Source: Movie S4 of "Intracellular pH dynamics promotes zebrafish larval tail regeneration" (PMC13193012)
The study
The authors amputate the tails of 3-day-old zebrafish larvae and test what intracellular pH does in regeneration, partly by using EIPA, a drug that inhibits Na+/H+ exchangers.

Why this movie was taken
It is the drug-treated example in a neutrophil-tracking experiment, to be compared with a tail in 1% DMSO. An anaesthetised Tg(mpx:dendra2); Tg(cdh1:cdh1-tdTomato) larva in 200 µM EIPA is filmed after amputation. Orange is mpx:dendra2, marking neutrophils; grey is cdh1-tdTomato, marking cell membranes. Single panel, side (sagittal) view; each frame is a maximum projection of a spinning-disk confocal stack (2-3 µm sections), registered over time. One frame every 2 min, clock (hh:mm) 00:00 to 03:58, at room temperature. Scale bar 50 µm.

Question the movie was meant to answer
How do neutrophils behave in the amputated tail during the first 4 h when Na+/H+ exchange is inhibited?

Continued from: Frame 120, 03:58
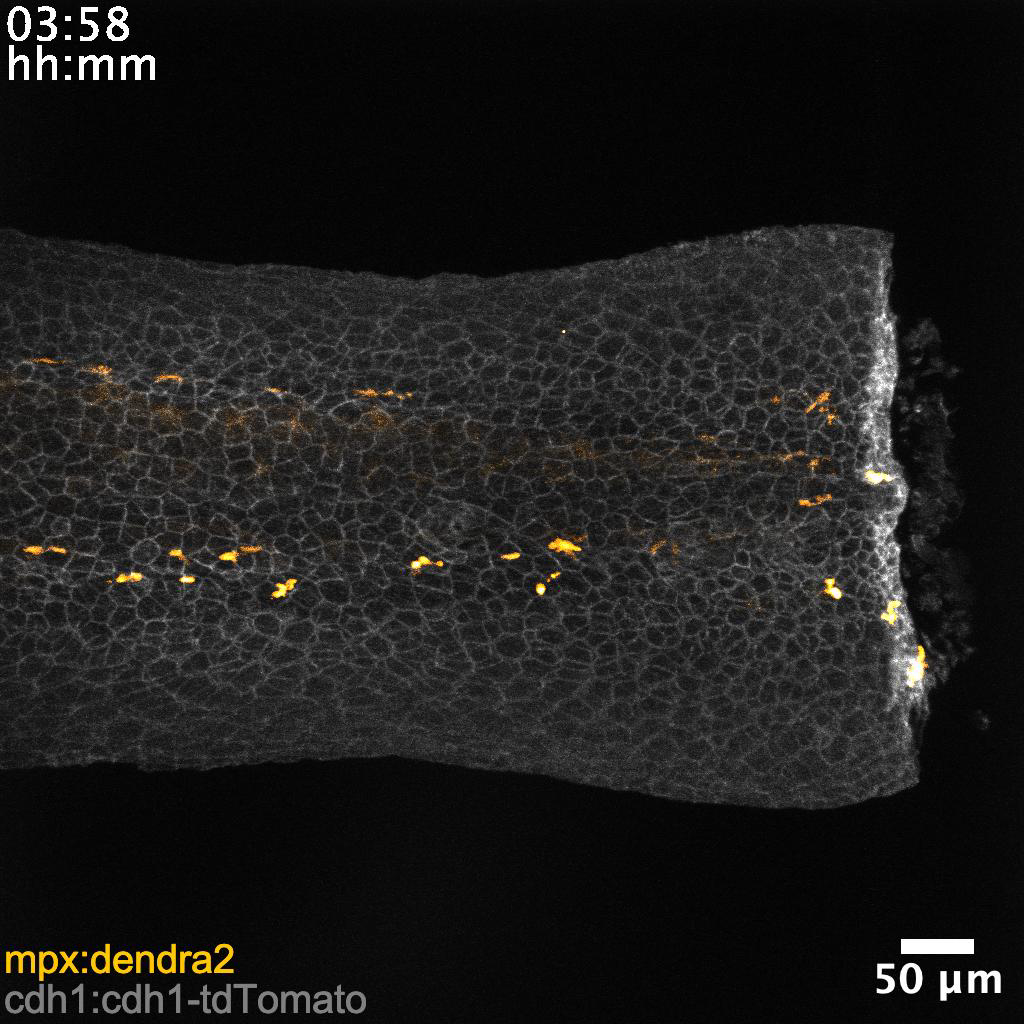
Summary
Cut tissue closes its epidermis and sends out attractants; neutrophils leave ventral tissue, crawl by actin-driven protrusion, and gather at the damage. Here the epidermal margin narrowed from about 390 to 265 µm by 00:34, then spread again to about 330 µm at 01:30 and 375 µm at 03:58. Rounded dark spaces opened behind it and later faded. Some neutrophils crawled from the first minutes, but readiness and direction differed. Those nearest the cut advanced, then several stalled about 120 µm short. Two trunkward cells left their niche together by about 00:34, separated in the ventral fin and, although one overlapped another cell on the way, were probably the first two at the margin, by about 01:16, after crawling at up to 12-16 µm/min. A neutrophil from the trunk probably passed the stalled group and joined them by 02:04. Four were there by 02:30 and about five near the cut from 03:00 to 03:58, patrolling, backing away and returning, while others remained far behind.

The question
The movie answers this partly. Neutrophils in this tail can mobilise, crawl fast, reach the wound and patrol it (00:52, 02:30, 03:58), so if this is the EIPA tail, Na+/H+ exchange inhibition does not abolish motility or wound-directed migration. Recruitment is late and selective: first arrival at about 01:16, several cells stalled or turned trunkward, and a plateau of about five. In the companion DMSO tail, about six neutrophils' worth of signal lies within 100 µm of the cut by 00:40, when this tail has almost none. That fits slower recruitment under EIPA, but the DMSO tail had about four neutrophils within that distance in its first frame, while here the nearest clear ones were about 180 µm away. The uncut movies, apparently of the same larvae, show similarly different starting positions. With one larva each, drug effect and starting position cannot be separated. Intracellular pH is not measured, and the treatment label rests on file order.

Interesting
1. The stump margin contracts by about a third until 00:34, then re-spreads to near its first width as crisp polygonal cells become visible near the cut. The DMSO tail narrows less (about 360 to 300 µm) and re-spreads sooner, reaching about 350 µm by 00:52. Contractile tension may relax more slowly here. I am confident of the shape change, less so of its cause, since fin unfolding could contribute. Imaging myosin and laser-cutting the margin early and late, in several larvae per treatment, would test it.

2. Several neutrophils stall about 120 µm from the cut near the midline, while others pass through the ventral fin. One leader stays about two hours, then breaks out, and another cell runs past it on the midline side at up to 20 µm/min (01:48-01:54). A fixed barrier is therefore unlikely; local cues or slow repolarisation could hold cells. The stall is clear; its cause is a guess. Mapping tracks across larvae with vessel and matrix markers, in EIPA and DMSO, would test it.

3. The margin bulges slightly at the midline from about 03:00, whereas the DMSO tail grows a large round bulge at the same level. It could be the notochord bead, cells forced out of the cut notochord by contraction of the body axis (PMC6167316), and EIPA might limit it. Confidence is low, because the cut levels may differ. A notochord marker, with matched cuts, would test it. The dark spaces behind the margin also appear in DMSO, so they do not need EIPA. They last over an hour here, far longer than the 15 min or so that basal cells take to shrink back after swelling in hypotonic wounds (PMC7721437), so fluid pockets in a folded margin are as likely as swollen cells.

